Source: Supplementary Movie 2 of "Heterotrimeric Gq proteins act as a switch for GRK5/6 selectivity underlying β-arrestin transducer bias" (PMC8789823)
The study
The authors use human HEK293A cells to examine how the angiotensin II type-1 receptor (AT1R), receptor kinases (GRKs), the G protein Gq and β-arrestin work together under different ligands.

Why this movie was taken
It is part of the two-colour single-molecule tracking of AT1R with a GRK, here GRK2. The cells lack GRK2, 3, 5 and 6 and express HaloTag-AT1R labelled with SF650 (magenta) and SNAP-tag-GRK2 labelled with TMR (green). TIRF microscopy shows labelled molecules at or near the plasma membrane facing the coverslip. Three panels: AT1R (left), GRK2 (middle), merged (right). Clips are labelled by treatment: the first is vehicle, the last YM + Ang II (Gq inhibitor YM-254890, then angiotensin II). The study also used Ang II alone and TRV027, a β-arrestin-biased ligand; these are probably the clips in between, but this was not checked. In the methods, recordings were made 15 to 30 min after ligand or vehicle, and different cells were recorded. About 33 ms per frame, shown in real time. Scale bar 5 µm.

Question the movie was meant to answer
How do AT1R and GRK2 molecules move, cluster and colocalize at the membrane, and does this differ between treatments?

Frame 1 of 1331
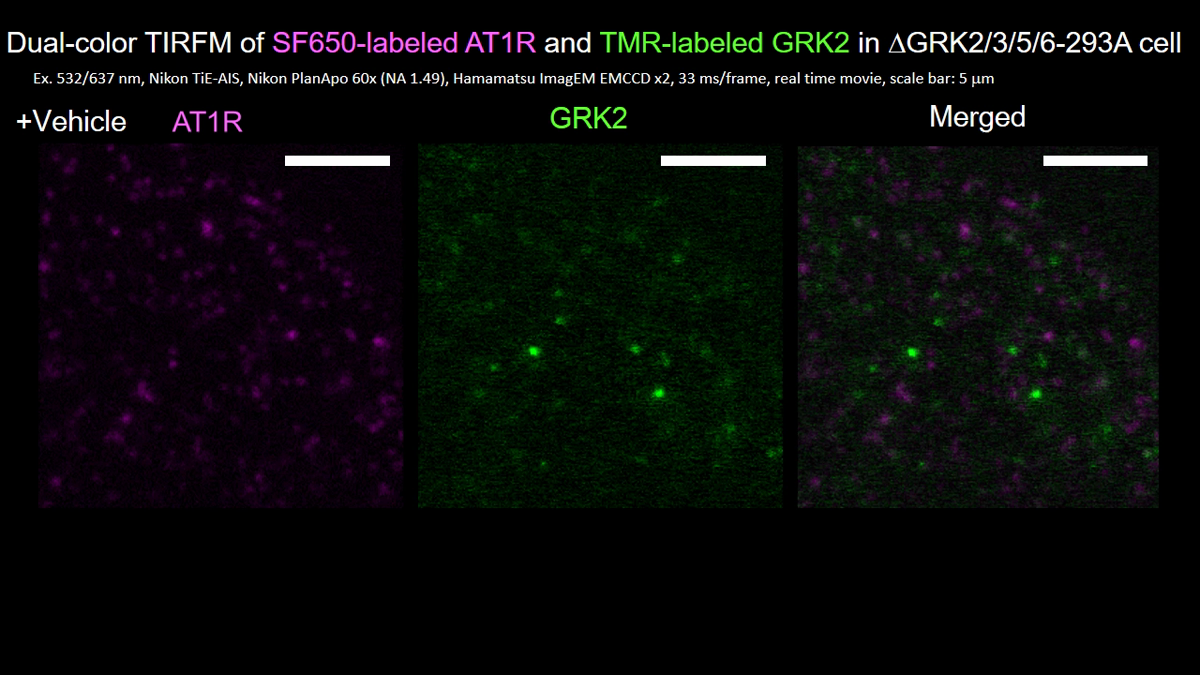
AT1R is a seven-helix receptor in the plasma membrane. When angiotensin II activates it, it switches on Gq, whose freed Gβγ, with membrane lipid, can draw GRK2 out of the cytosol. In other work, GRK2 then phosphorylates the receptor's C-terminal tail, β-arrestin binds there, and the receptor is often gathered into clathrin-coated pits and internalised. Because these cells lack GRK2, 3, 5 and 6, the tagged GRK2 acts without untagged copies of itself or those relatives. Blocking Gq with YM-254890 in the last clip should test whether GRK2 still reaches ligand-bound AT1R without Gq's help.

Under vehicle, the receptors are spread over the basal membrane as many separate, mostly dim spots, probably single molecules or small groups; a few brighter ones could be clusters or receptors that happen to lie close together. They thin out toward one corner, probably the cell margin. GRK2 is sparse: two bright spots and a handful of faint ones over a weak haze, as expected for a mainly cytosolic kinase that visits the membrane only occasionally. Most distinct GRK2 spots lie apart from AT1R, although a few faint ones may overlap it. Without agonist, there is thus little sign of stable pairing, but one frame cannot show motion or how long contacts last.

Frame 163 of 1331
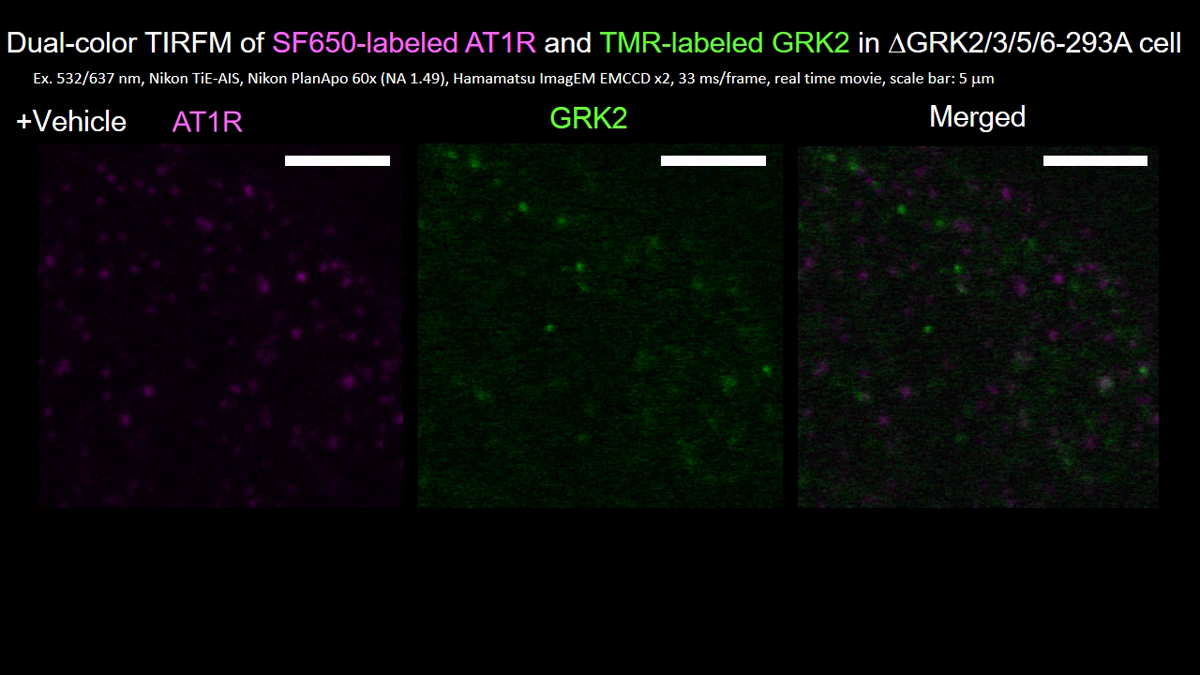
Without agonist, GRK2 mixes brief membrane visits with longer stays at several faint, fixed sites. The first 0.7 s is a held image, so this covers about 4.6 s of motion. One of the two brightest GRK2 spots is gone about 0.2 s after motion starts and the other by about 0.6 s, through detachment, movement or bleaching. At least four dimmer GRK2 sites hold their positions for about 3.5 s or more without clear AT1R, probably bound to something immobile, though molecules stuck to the glass could look the same. Another held site shares its place with a faint AT1R spot for about 2 s, which could be pairing or chance.

AT1R spots rearrange, consistent with receptors diffusing in the membrane, although a few keep the same place. Their number falls by about 40% as they dim, most simply through SF650 bleaching rather than internalisation.

Most sharp GRK2 spots still lie apart from receptors. A broader patch near the cell's edge carries both signals. GRK2 there roughly doubles over the last 2 s, and AT1R begins to rise more than 1 s after it. That order fits a receptor cluster or endocytic site gaining both proteins better than steady autofluorescent material, though a patch moving toward the glass could brighten both.

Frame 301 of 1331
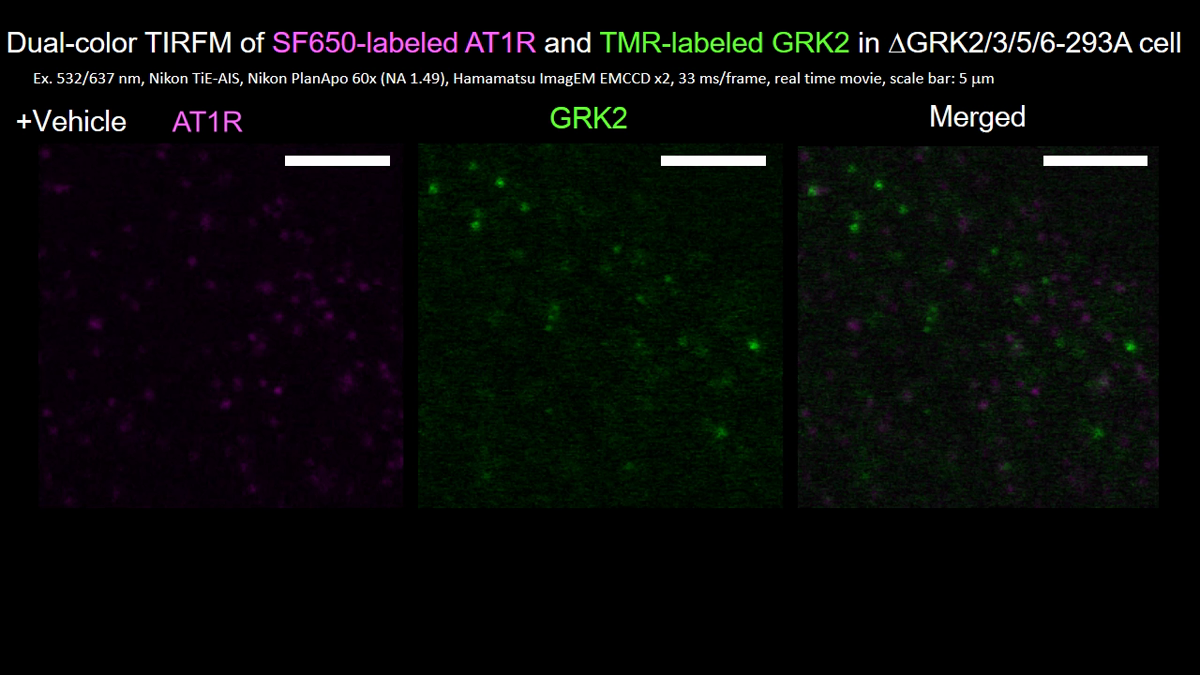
Under vehicle, GRK2 still combines brief visits with longer stays at a few fixed sites, and one of those sites now briefly carries a receptor. One GRK2 spot holds its position through the whole 4.6 s, and a brighter neighbour, once it appears, stays put for about 2.3 s. At another site the GRK2 signal disappears for more than 1 s, then returns brightly to nearly the same place before dimming. This could be rebinding at a local docking site, dye blinking, or a second molecule arriving by chance.

These sites carry no obvious AT1R signal. GRK2 may be held there by membrane lipid or by Gβγ from other receptors, although label stuck to the glass could look the same. Near the cell's edge, however, an AT1R spot joins a GRK2 molecule that is already held in place, overlaps it for about 0.8 s and leaves. The kinase is gone within about 0.7 s more. This is the clearest basal encounter in the clip; it could be a short kinase–receptor contact or a chance crossing.

The broad shared patch nearby peaks early, then loses about half of both signals over the next 2 to 3 s. Losing both together fits departure from the membrane or the TIRF zone, although bleaching contributes. Elsewhere AT1R stays dispersed and keeps rearranging as it fades.

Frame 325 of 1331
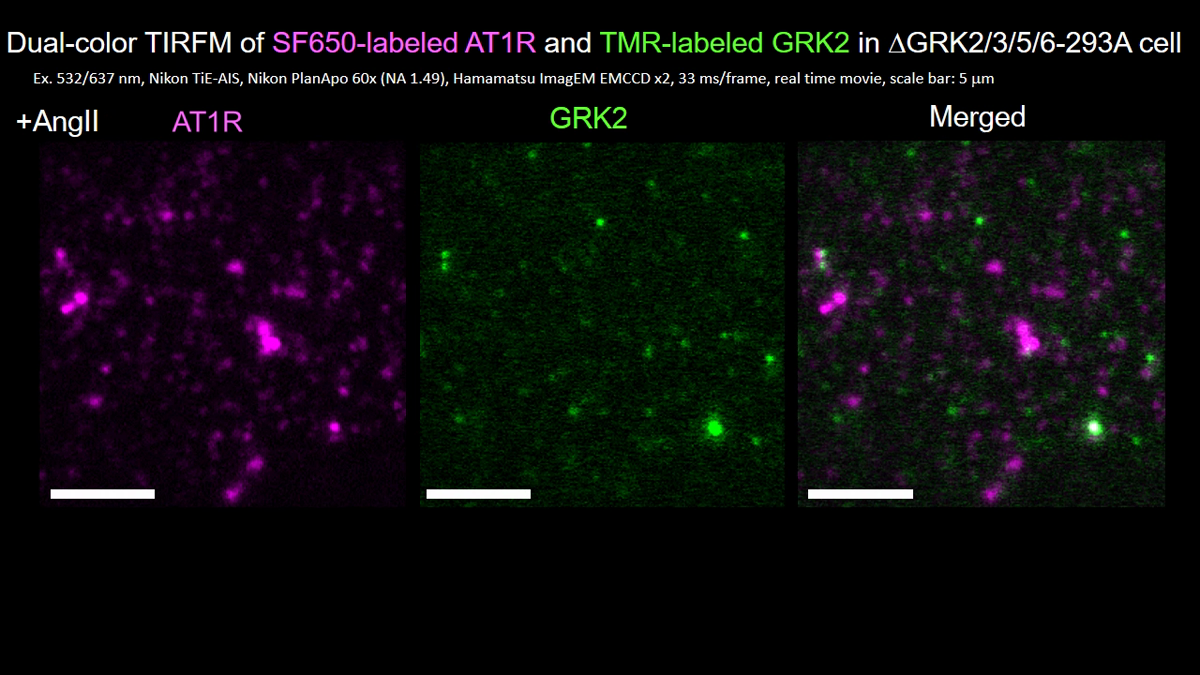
The movie now shows a different cell, recorded 15 to 30 min into angiotensin II, when AT1R should be activating Gq and being taken up. Some receptors are gathered into bright clusters, the largest more than 1 µm long, among many dim, dispersed spots. That is too large for one clathrin-coated pit, so it probably holds several neighbouring pits, or endosomes just beneath the membrane. The stronger AT1R signal overall may only reflect unbleached dye, labelling or display scaling.

GRK2 remains sparse, but its brightest spot coincides with a compact AT1R spot, and a close GRK2 pair at one side partly overlaps another. This fits several kinases gathered at active receptors, though autofluorescent material could also give both signals. The largest AT1R clusters carry little GRK2; perhaps their receptors have already been phosphorylated and passed to β-arrestin. Several GRK2 spots still stand alone, possibly held by Gβγ. A single frame cannot show how long any contact lasts.

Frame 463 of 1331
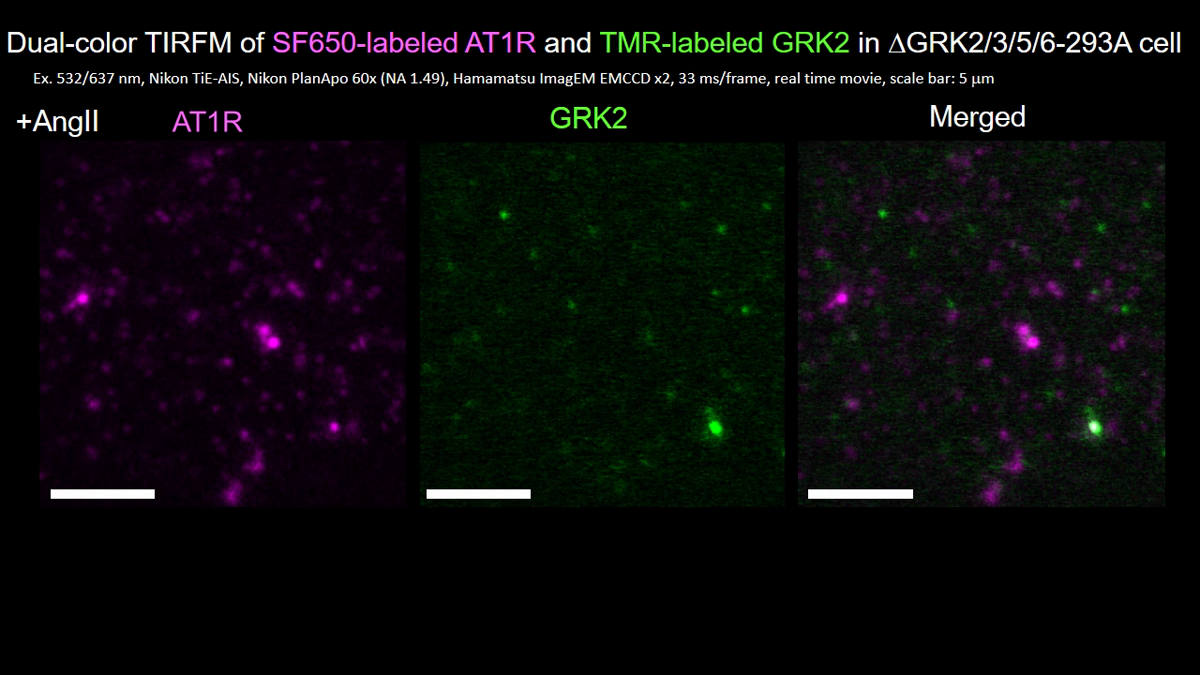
Angiotensin II-treated receptors now separate into two populations: AT1R held in fixed clusters and dim AT1R spots that keep rearranging around them. The clip opens on a held image, so this motion covers about 3.7 s. The large clusters stay in place, as expected for receptors trapped in coated pits or slow endosomes. Their loss of signal is uneven: two compact clusters lose about half or more, the central one about a third, while others hardly change. Bleaching alone should dim them more evenly, so some receptors have probably left individual clusters, or those clusters have moved deeper.

Most GRK2 still visits briefly. The close pair beside AT1R is largely gone as motion starts, leaving at most a faint trace. Another GRK2 site stays occupied for about 3 s without obvious AT1R, with brightness jumping and falling as if a second molecule came and went, then empties. Two sites persist throughout. One is the brightest shared spot, which could be a stable AT1R–GRK2 assembly with several kinases, but its unusual steadiness keeps autofluorescent material plausible. The other is much dimmer and sits about 0.3 µm from a fading AT1R patch, perhaps GRK2 docked at its rim. The big clusters show only faint, intermittent GRK2, so receptor clustering here does not require lasting GRK2 accumulation.

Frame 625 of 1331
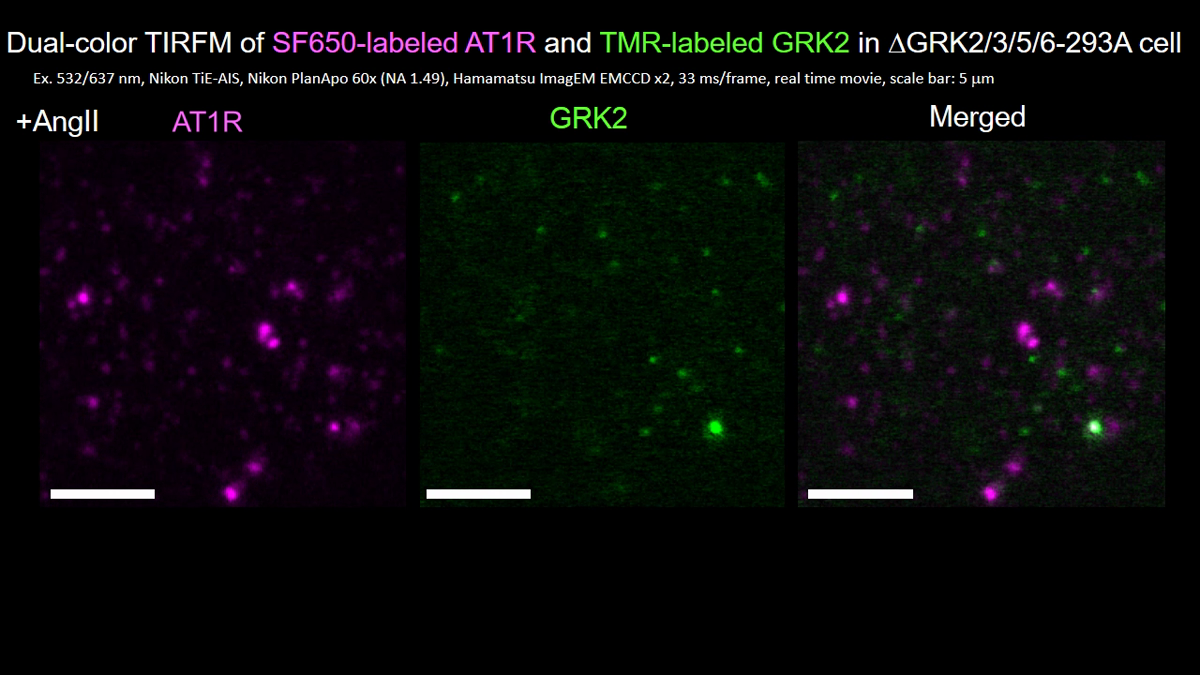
Under angiotensin II, AT1R is still being gathered into clusters while GRK2 makes long stops near some of them. Over these 5.3 s, a new compact AT1R spot brightens several-fold within about 0.8 s, starting about 1.5 s in, below the large central cluster toward one side. It then stays, as expected if diffusing receptors are caught in a coated pit or a loaded endosome reaches the membrane. Above it, a GRK2 site that was already held remains occupied in every sample, about 0.3 µm from an AT1R patch that fades and then regains its signal over the last 1 to 2 s. A kinase held at such a site could be serving receptors as they arrive. The large cluster's two lobes become easier to tell apart as the material around them dims, but they keep their spacing of about 0.7 µm, fitting neighbouring pits or endosomes.

Another GRK2 spot stays about 0.6 µm from an AT1R spot for about 4.6 s, then vanishes. It is too far away to be bound to those receptors, so lipid or Gβγ probably holds it.

Late on, a hazy GRK2 patch gives way within about 0.3 s to several separate spots, mostly off AT1R, some staying near the same places for most of a second. Local Gβγ could recruit them, or a passing vesicle may have carried the haze.

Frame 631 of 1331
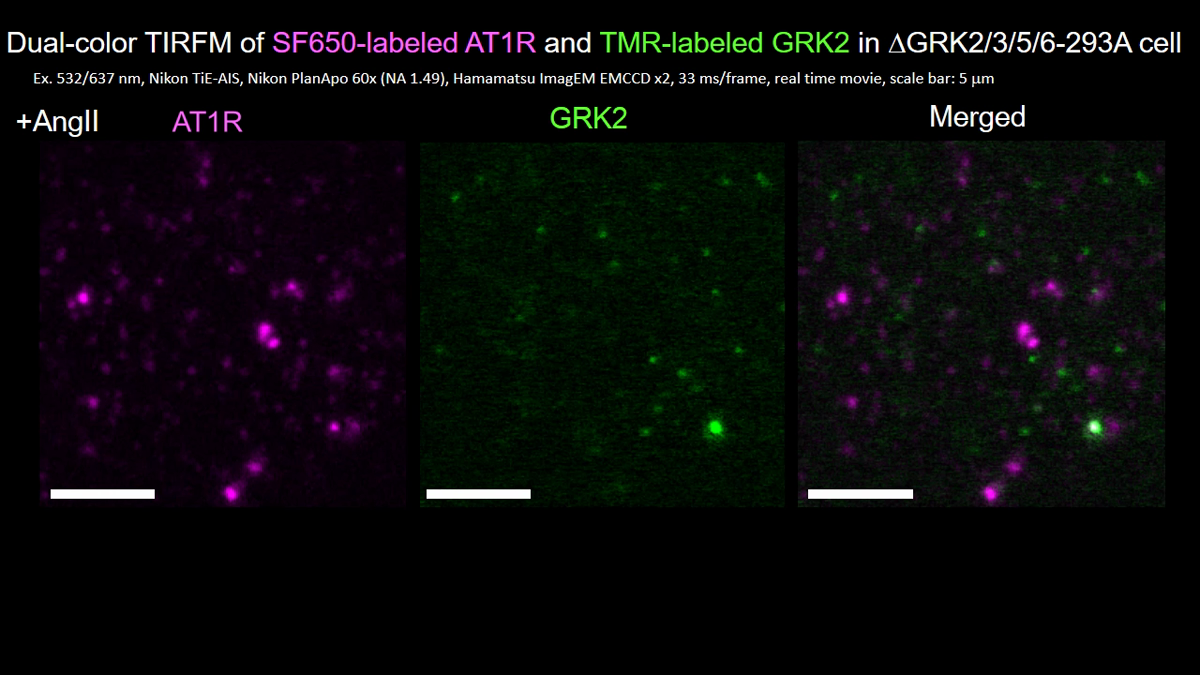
Nothing biological can be read from this 0.2 s: AT1R and GRK2 look the same throughout, down to the faint background, so the angiotensin II clip is most likely being held on its last image. In living cells, freely diffusing membrane receptors would typically shift by a few tenths of a micrometre in this time, and some GRK2 visits would probably begin or end. The stillness therefore does not mean that receptors have become trapped or that GRK2 has bound stably, and it should not be added to any dwell time.

The held image does show the state this cell had reached. AT1R is divided between bright clusters, including the two-lobed central one, and many dim, dispersed spots. Most GRK2 spots stand apart from the receptor clusters, while the brightest still coincides with a compact AT1R spot. Whether that spot is a kinase–receptor assembly or autofluorescent material remains unresolved.

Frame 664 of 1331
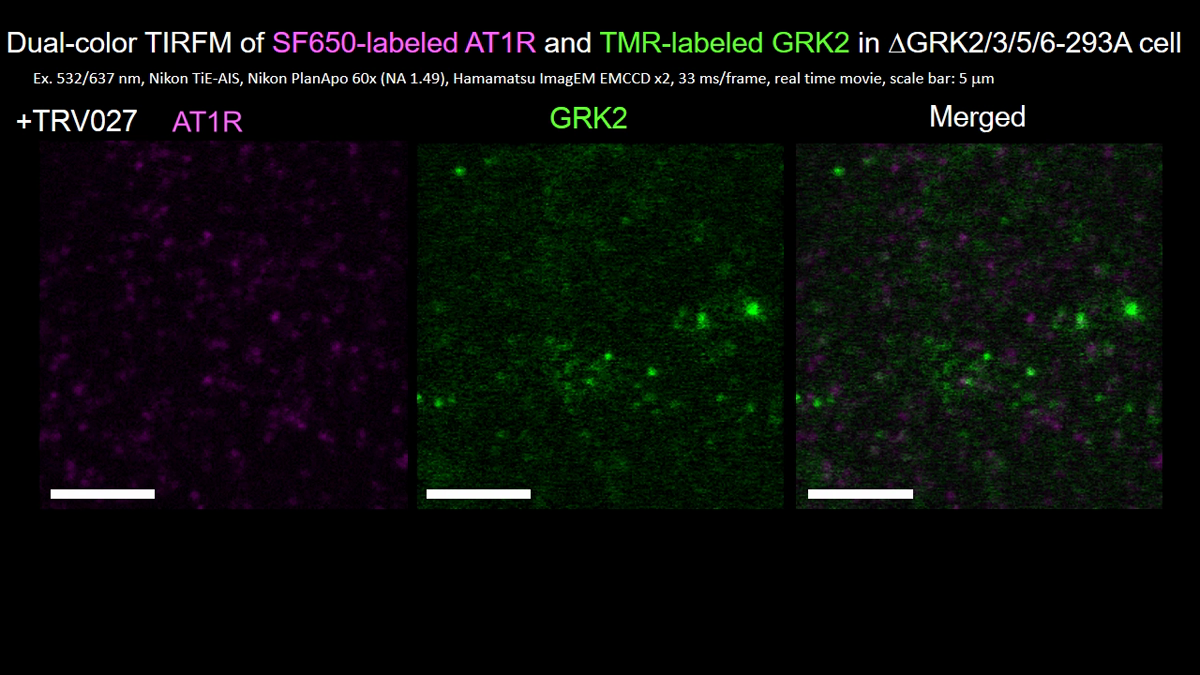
The movie now shows another cell, treated with TRV027, a ligand that favours β-arrestin coupling while activating Gq weakly. AT1R lacks the large, bright clusters seen in the angiotensin II cell and instead lies in many dim, dispersed spots, much as under vehicle. With little active Gq to free Gβγ and GRK5/6 absent, receptors may be poorly phosphorylated and so rarely gathered into coated pits. Differences in labelling, expression or display scaling could also make clusters less obvious, and this compares single cells.

GRK2 nevertheless reaches the membrane zone: several bright spots and a hazy patch of weaker ones stand over a noisier background. Most bright spots carry no clear AT1R, so GRK2 presence here need not mean receptor recruitment; only a few faint spots, one within the patch, overlap it. The patch could be cytosolic GRK2 where the cell lies closer to the glass, or GRK2 on membrane or vesicles. One frame cannot show how long any contact lasts.

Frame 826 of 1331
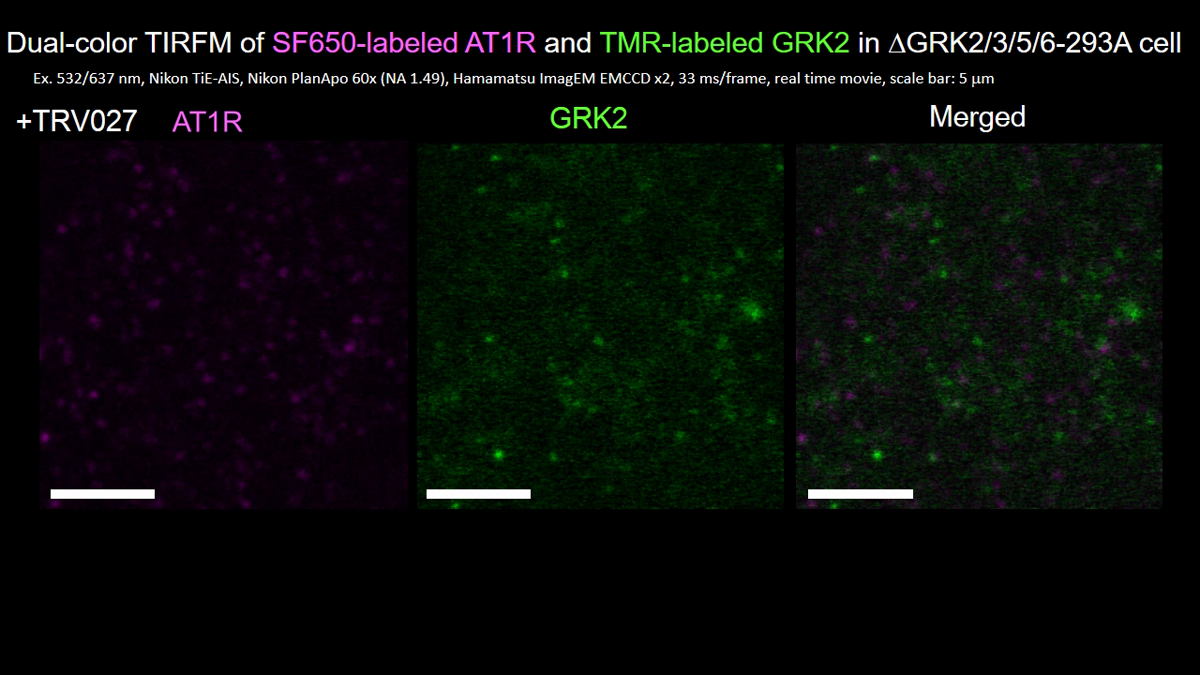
Under TRV027, GRK2 combines brief visits with stays at a few fixed membrane sites, and at one of them it shares its place with AT1R for about 2 s. The clip opens on a held image, so this covers about 4.7 s of motion. Within the central patch, one bright GRK2 spot lies on an AT1R spot from the start. The kinase signal fades by about 2 s while receptor signal lingers a little longer, as expected if GRK2 leaves or bleaches first. A nearby GRK2 spot has AT1R on or beside it for about 1.5 s, then loses more than half its brightness in a few tenths of a second. A third holds the same site for about 4 s with almost no AT1R before vanishing, so local Gβγ or membrane lipid could be holding it, although dye stuck to glass is not excluded. Short kinase–receptor contacts are therefore possible under this ligand, though with so many dim receptors some overlap is chance.

The patch repeatedly resolves into separate spots, which makes recurrent GRK2 docking or vesicles more likely than simple cytosolic haze. The brightest structure loses about half its signal within the first 3 s and becomes irregular, so it is probably a GRK2-rich assembly or vesicle rather than one molecule.

AT1R spots rearrange without building large clusters. Both labels dim somewhat, most simply through bleaching.

